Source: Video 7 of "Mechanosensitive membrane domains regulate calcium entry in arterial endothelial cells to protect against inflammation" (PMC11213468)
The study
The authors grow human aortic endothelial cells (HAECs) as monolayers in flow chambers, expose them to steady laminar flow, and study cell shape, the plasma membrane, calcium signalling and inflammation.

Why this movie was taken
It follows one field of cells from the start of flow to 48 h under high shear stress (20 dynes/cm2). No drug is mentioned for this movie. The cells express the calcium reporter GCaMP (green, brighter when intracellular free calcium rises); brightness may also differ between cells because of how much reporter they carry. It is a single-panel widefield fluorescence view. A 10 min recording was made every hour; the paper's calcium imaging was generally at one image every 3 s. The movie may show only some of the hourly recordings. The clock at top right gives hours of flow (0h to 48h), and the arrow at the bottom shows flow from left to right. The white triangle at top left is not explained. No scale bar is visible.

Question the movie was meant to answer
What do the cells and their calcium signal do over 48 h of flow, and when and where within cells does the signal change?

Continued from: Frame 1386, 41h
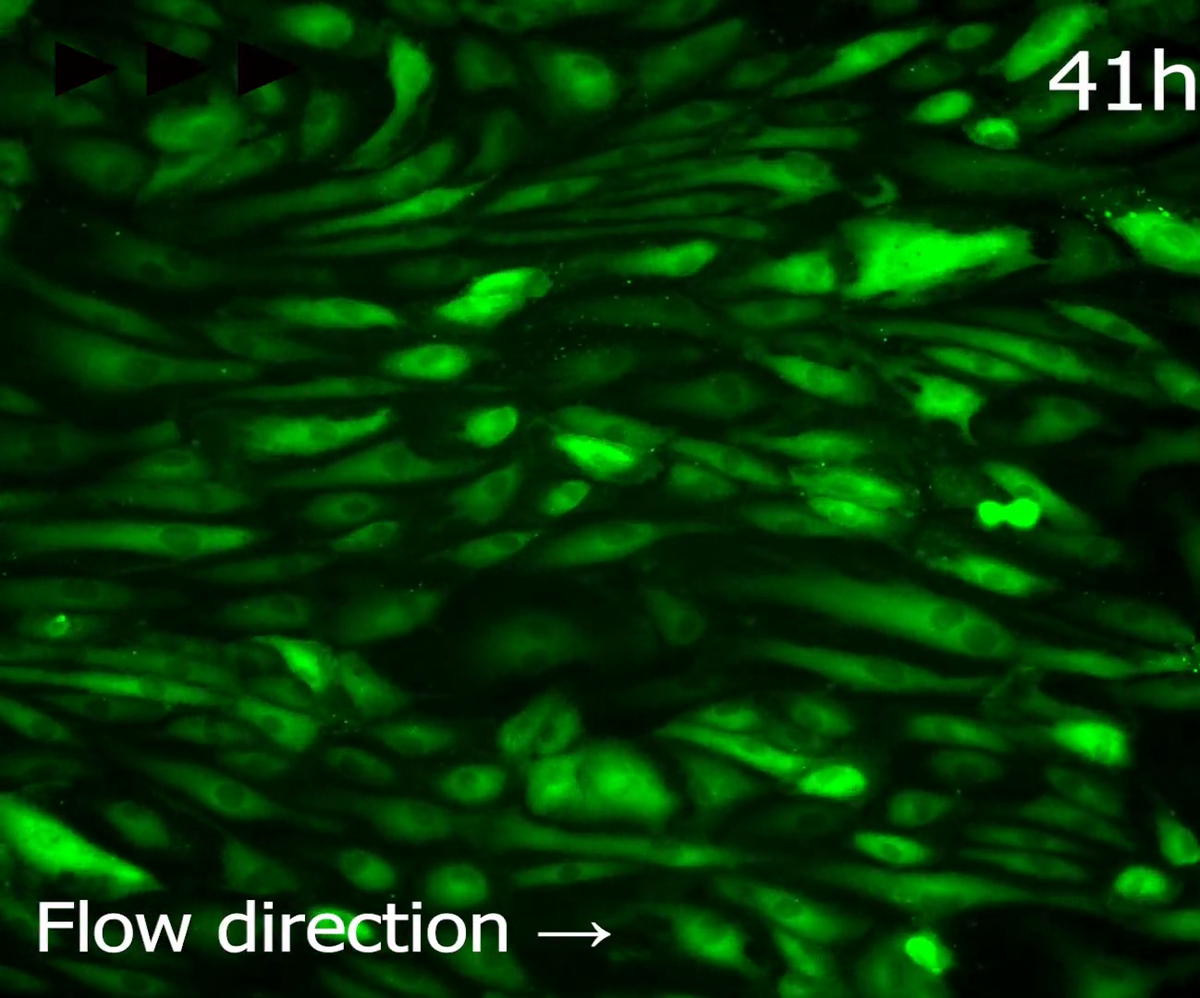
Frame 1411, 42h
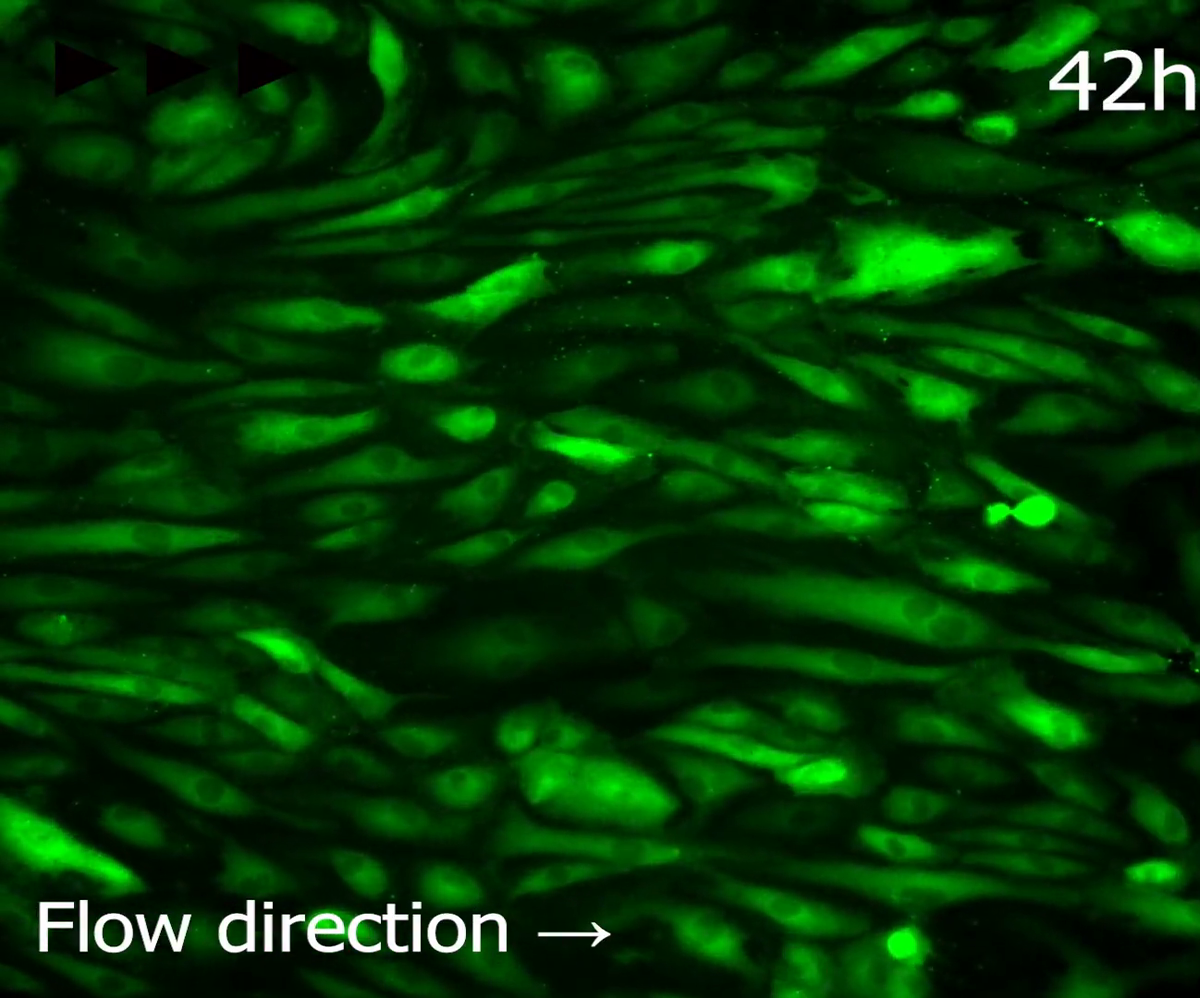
The endothelial layer keeps its streamwise order, and a pale aligned cell in the upstream half signals at its rear. Its downstream tip roughly doubles its GCaMP signal at 41h, and is at rest in the samples before and after without having reshaped. Calcium entering or released at that tip is the likely cause.

Near the downstream edge, one bright cell spreads a pale, fan-shaped lamella against the flow, and its body follows further than most neighbours move. Actin-driven protrusion probably leads. GCaMP is faint in the fan and strong in the rear body, as a thin front and thick rear would give without any calcium gradient.

The suspected dividing cell now looks less like cytokinesis: its lobes become clearly unequal, the downstream one swelling into a large sphere and the upstream one shrinking to a small, angular body on a thin neck. Blebbing or fragmentation of a dying cell is now more likely, though asymmetric division remains possible. Near the lower margin, another compact cell becomes a bright sphere, with its fate open.

In the middle, the ragged bright pair slims and an upper bright cell stretches into an oblique spindle. No layer-wide calcium rise appears.

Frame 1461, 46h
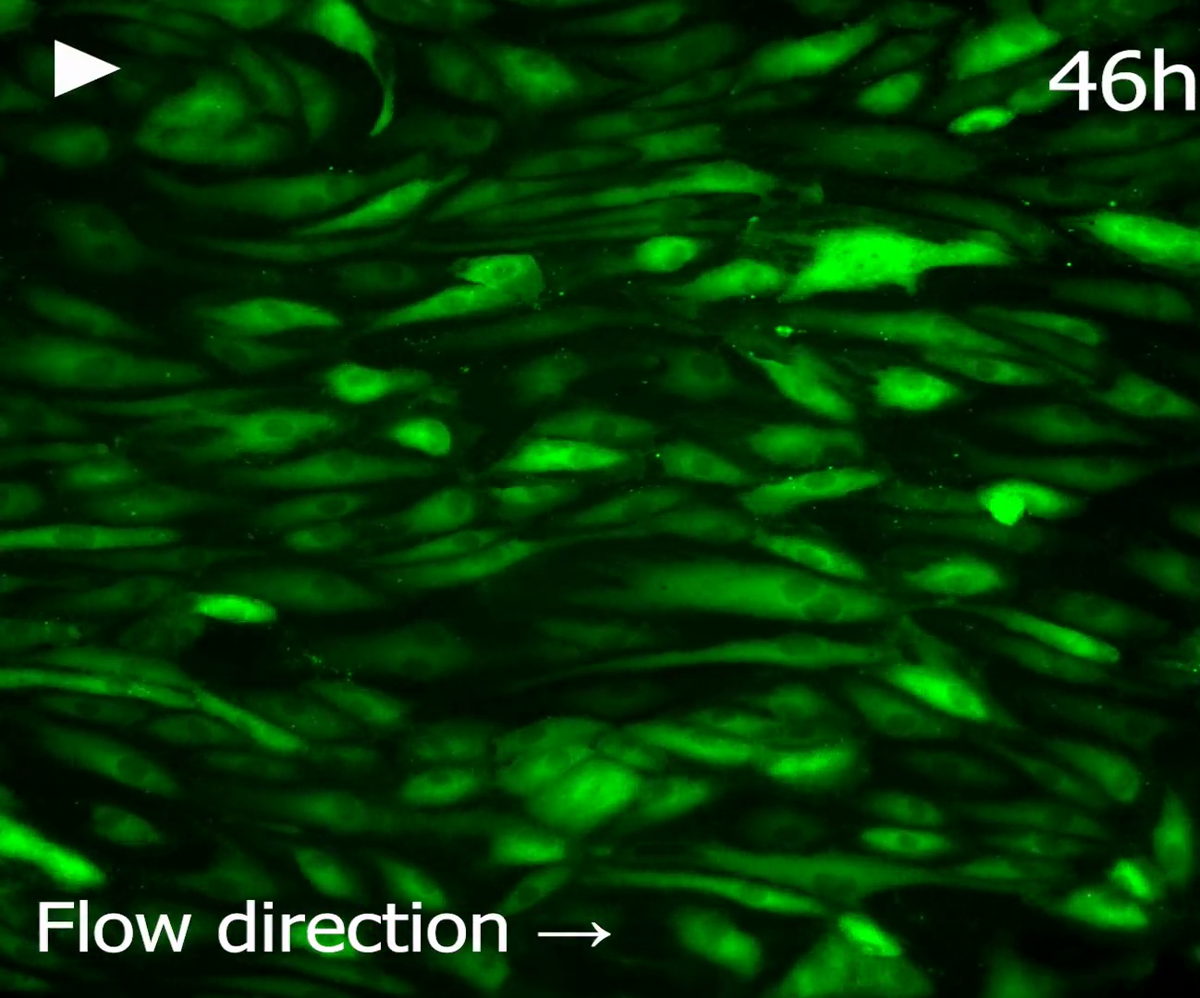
The endothelial layer keeps its streamwise order while crowded cells sort themselves out and probable remains linger. The two-lobed body is a single small sphere by 43h and stays compact, with no pair of respreading daughters, further favouring fragmentation over division. By 44h a neighbouring spindle shortens, brightens and curls against it, and they remain together at 46h. The neighbour may be engulfing a dying cell, but passive contact or adhesion is possible, and its brightening may be thickening.

The sphere near the lower margin flattens into an elongated cell without visible division, so it was probably rounded temporarily.

Upstream of the sphere, two overlapping cells slide apart into separate spindles, probably by junction and adhesion turnover. The long, pale cell below them advances upstream further than its neighbours, confirming uneven migration. The fan-bearing cell narrows its lamella, and its GCaMP stays strongest in the thick body.

The pale aligned cell whose downstream tip flashed at 41h probably does so again at 45h: that tip brightens by about half, then returns to rest without reshaping, so rear calcium signals recur there. No layer-wide calcium rise appears.

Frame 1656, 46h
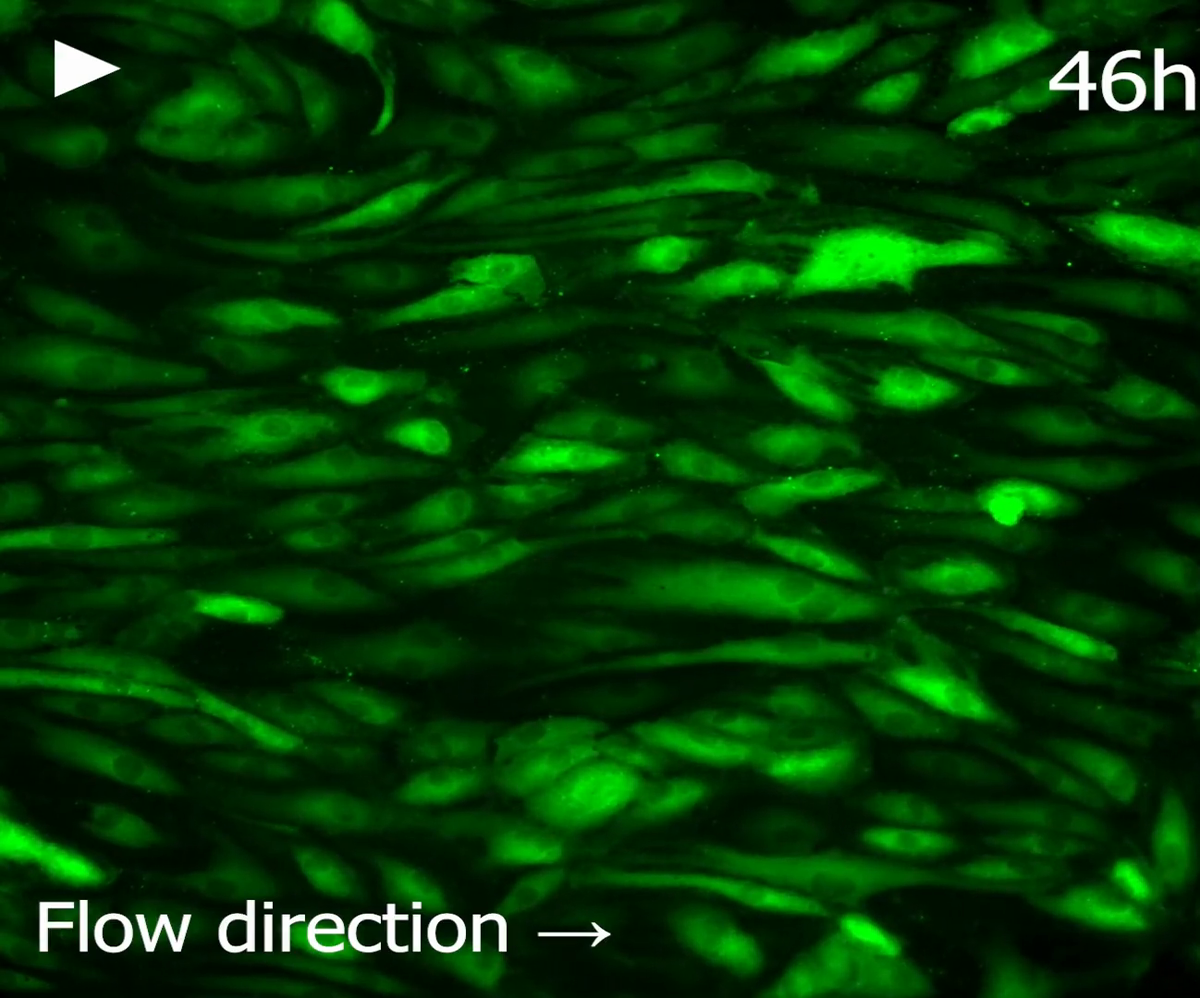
Several aligned endothelial cells now fire brief, local calcium signals, mostly at tapered ends or thin processes. At least eight separate sites flash in this 46h recording, each rising by about one third to more than double and falling back within roughly 25 s. Where the owner can be traced, the site is its downstream end: the slender mid-layer cell flashes along its thin tail at about 4, 5 and 8 min, and the pale upstream cell and a narrow spindle near the dark lower area flash at their downstream tips. In other cases overlap hides which cell owns the process. The cells do not reshape, and each flash is isolated from its neighbours, so thickening, focus drift or a wave through the layer explain this poorly.

Shear-gated entry through Piezo1, P2X4 or TRPV4, or ER release, could supply the calcium. In other cells, myosin pulling on adhesions gates Piezo1 locally (PMC6685976), so traction at a trailing end is another candidate.

Alignment is otherwise unchanged. A tiny bright fragment below the large bright cell disappears, probably washed away, while the suspected dying sphere stays against its curled neighbour.

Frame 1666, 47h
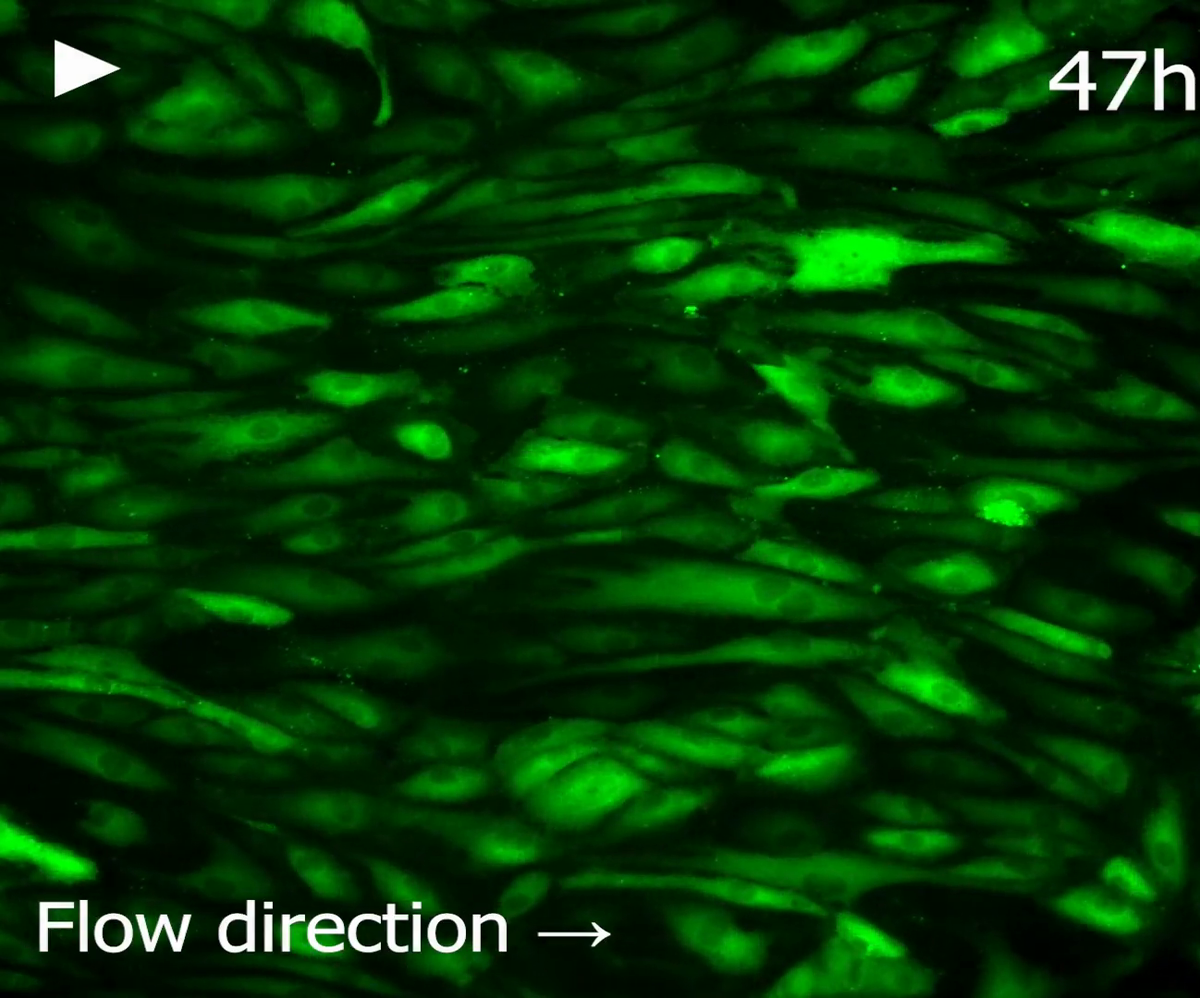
The suspected dying cell is now breaking up: its smooth sphere has become a granular cluster of tiny bright bodies, still held against the curled neighbour. This strongly favours apoptotic fragmentation over division, probably through caspase-driven blebbing. The neighbour has broadened into a streamwise oval, so it was only temporarily contracted. It could be engulfing the fragments, but the cluster may simply be stuck on top.

Elsewhere the layer stays aligned while cells migrate unevenly. Many upper cells shift slightly upstream while the dying cell's neighbourhood barely moves. A cell below the large bright one changes from an oblique oval into a wedge with a thin downstream tail, probably as its rear detaches slowly. Its GCaMP is strong in the wedge and weak in the tail, as cytoplasmic thickness predicts. The large bright cell advances its blunt upstream side and keeps its tapered rear.

The slender mid-layer cell signals again at the start of this recording: its thin downstream tail, dark in the first moments, more than doubles its GCaMP signal, at the site of the 46h flashes. No layer-wide calcium rise appears.

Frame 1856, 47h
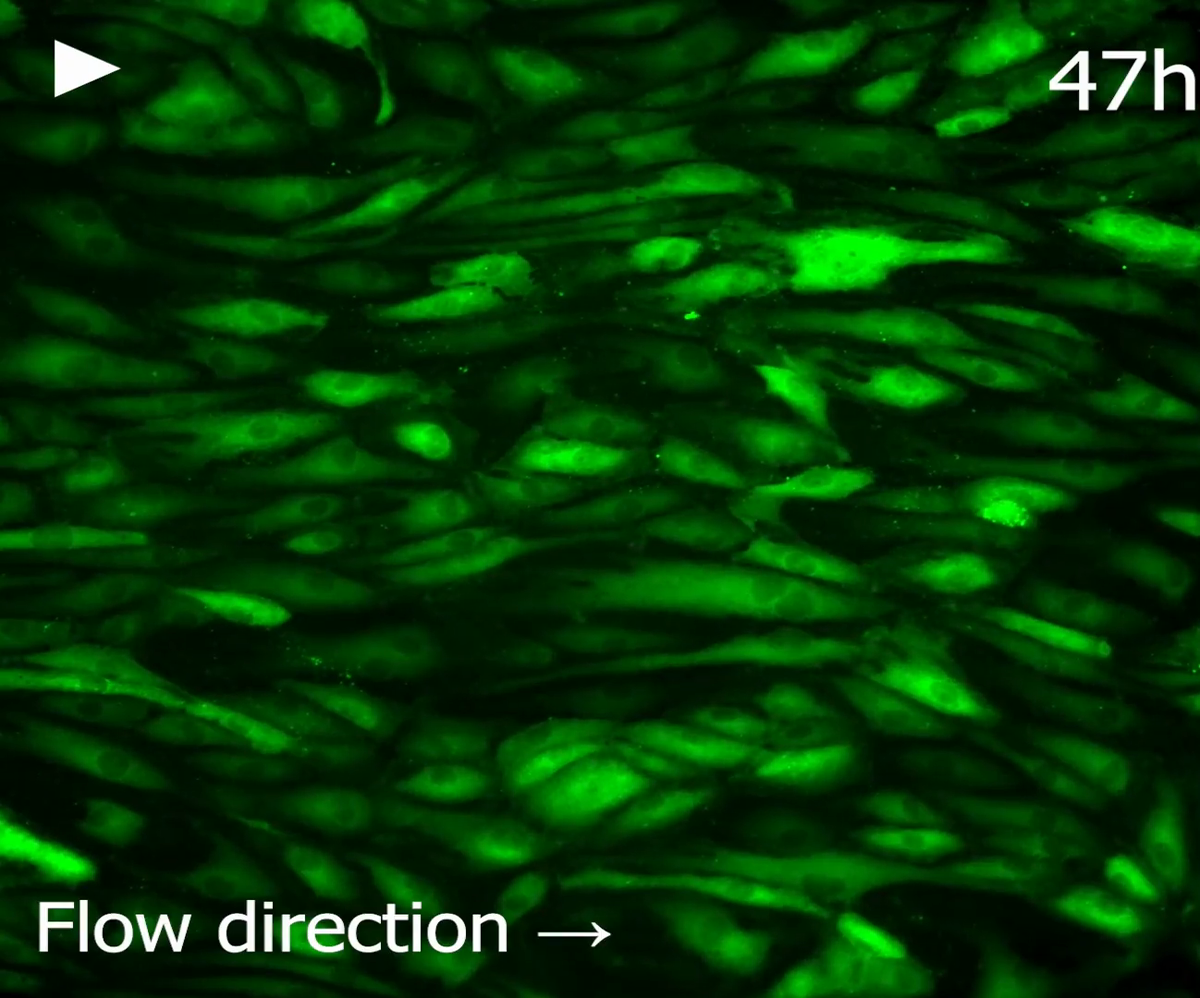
Most of the endothelial layer holds its shape over these minutes at 47h, but brief rear calcium signals recur in several cells. The slender mid-layer cell's tail, bright at the start, is dark about 12 s later and flashes again more than once, most strongly near 8 min. A broad cell with two nuclei brightens about fourfold in its tapered downstream end at 7 min, then more weakly about 2 min later. Two other thin sites flash twice each, and the narrow spindle near the dark lower area signals again at its downstream tip. Seven sites flash in all, each fading within about 25 s without retraction. That speed fits rapid calcium entry and clearance, by pumps such as SERCA and PMCA, better than thickening and thinning.

Nearby, a pale lamella beneath a bright streamwise cell becomes sharper and more angular, probably through actin remodelling. Near the lower downstream margin, an angular bright cell draws in its pointed end and becomes a smooth rod, probably by contraction.

The apoptotic-looking cluster stays attached and granular, without clear evidence of engulfment. Alignment is unchanged, and no layer-wide calcium rise appears.

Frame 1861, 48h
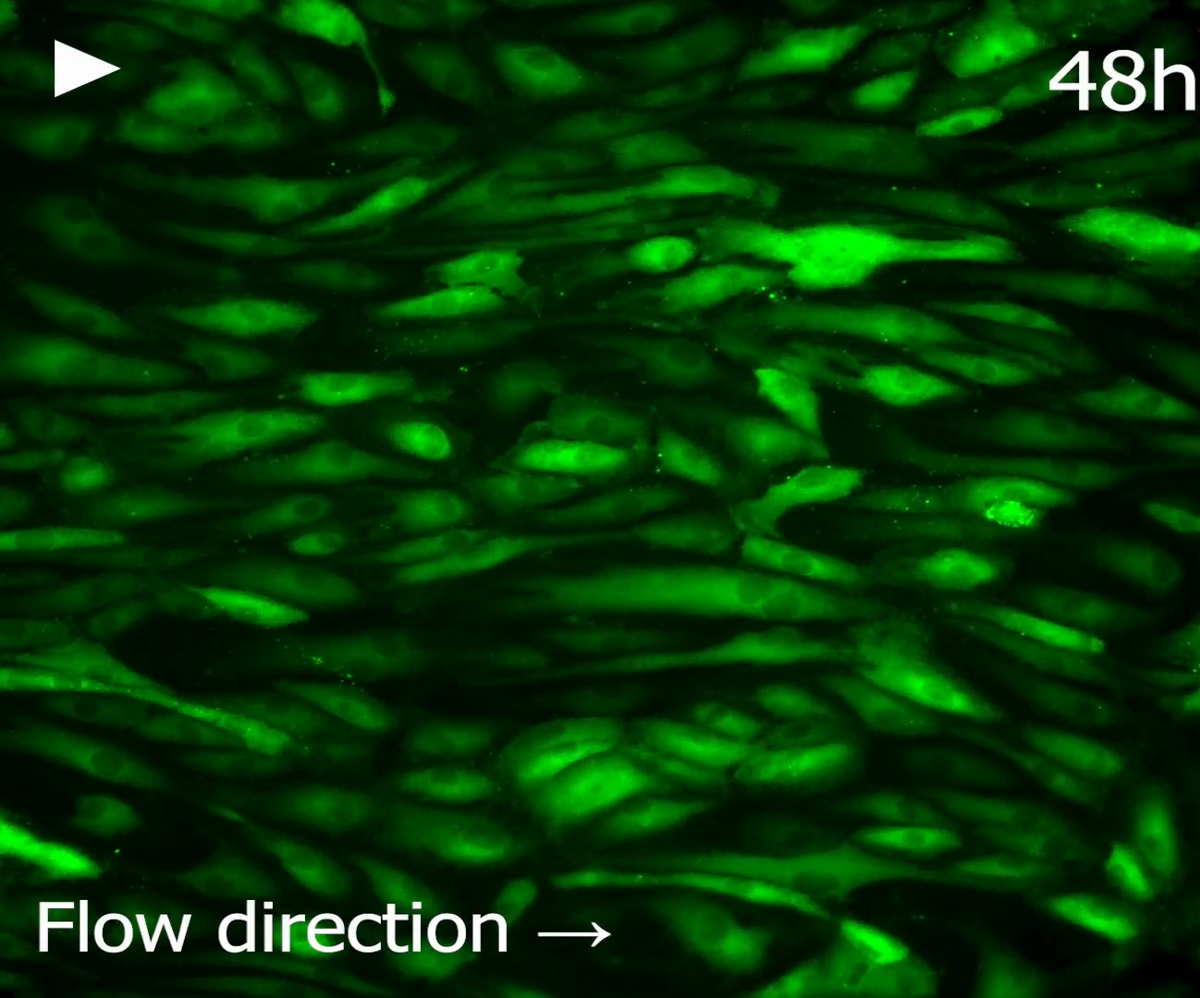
By 48h the endothelial layer is almost all streamwise but not static: its cells still extend fronts and withdraw rears. The large bright cell pushes a new tapered process upstream while its body and downstream tail barely move, probably through actin-driven protrusion. Below it, the wedge-shaped cell shortens its trailing tail, consistent with adhesion release.

The pale lamella and the bright cell above it now look continuous, with a visible nucleus, so the lamella I placed beneath that cell is probably part of it. One slim lower cell shifts slightly downstream while several neighbours move upstream, so upstream movement is a tendency rather than a rule.

The apoptotic-looking cluster remains granular against its neighbour, leaving engulfment unresolved. No layer-wide GCaMP rise or clear rear flash appears in this short step. Lasting alignment built up slowly, from about two thirds of the layer lying within 30° of the flow at 20h to nearly all of it now, though a few crowded cells are still oblique. The best calcium evidence so far is the brief, repeated signals at tapered ends of several aligned cells at 46h and 47h, downstream ends where the owner can be traced.

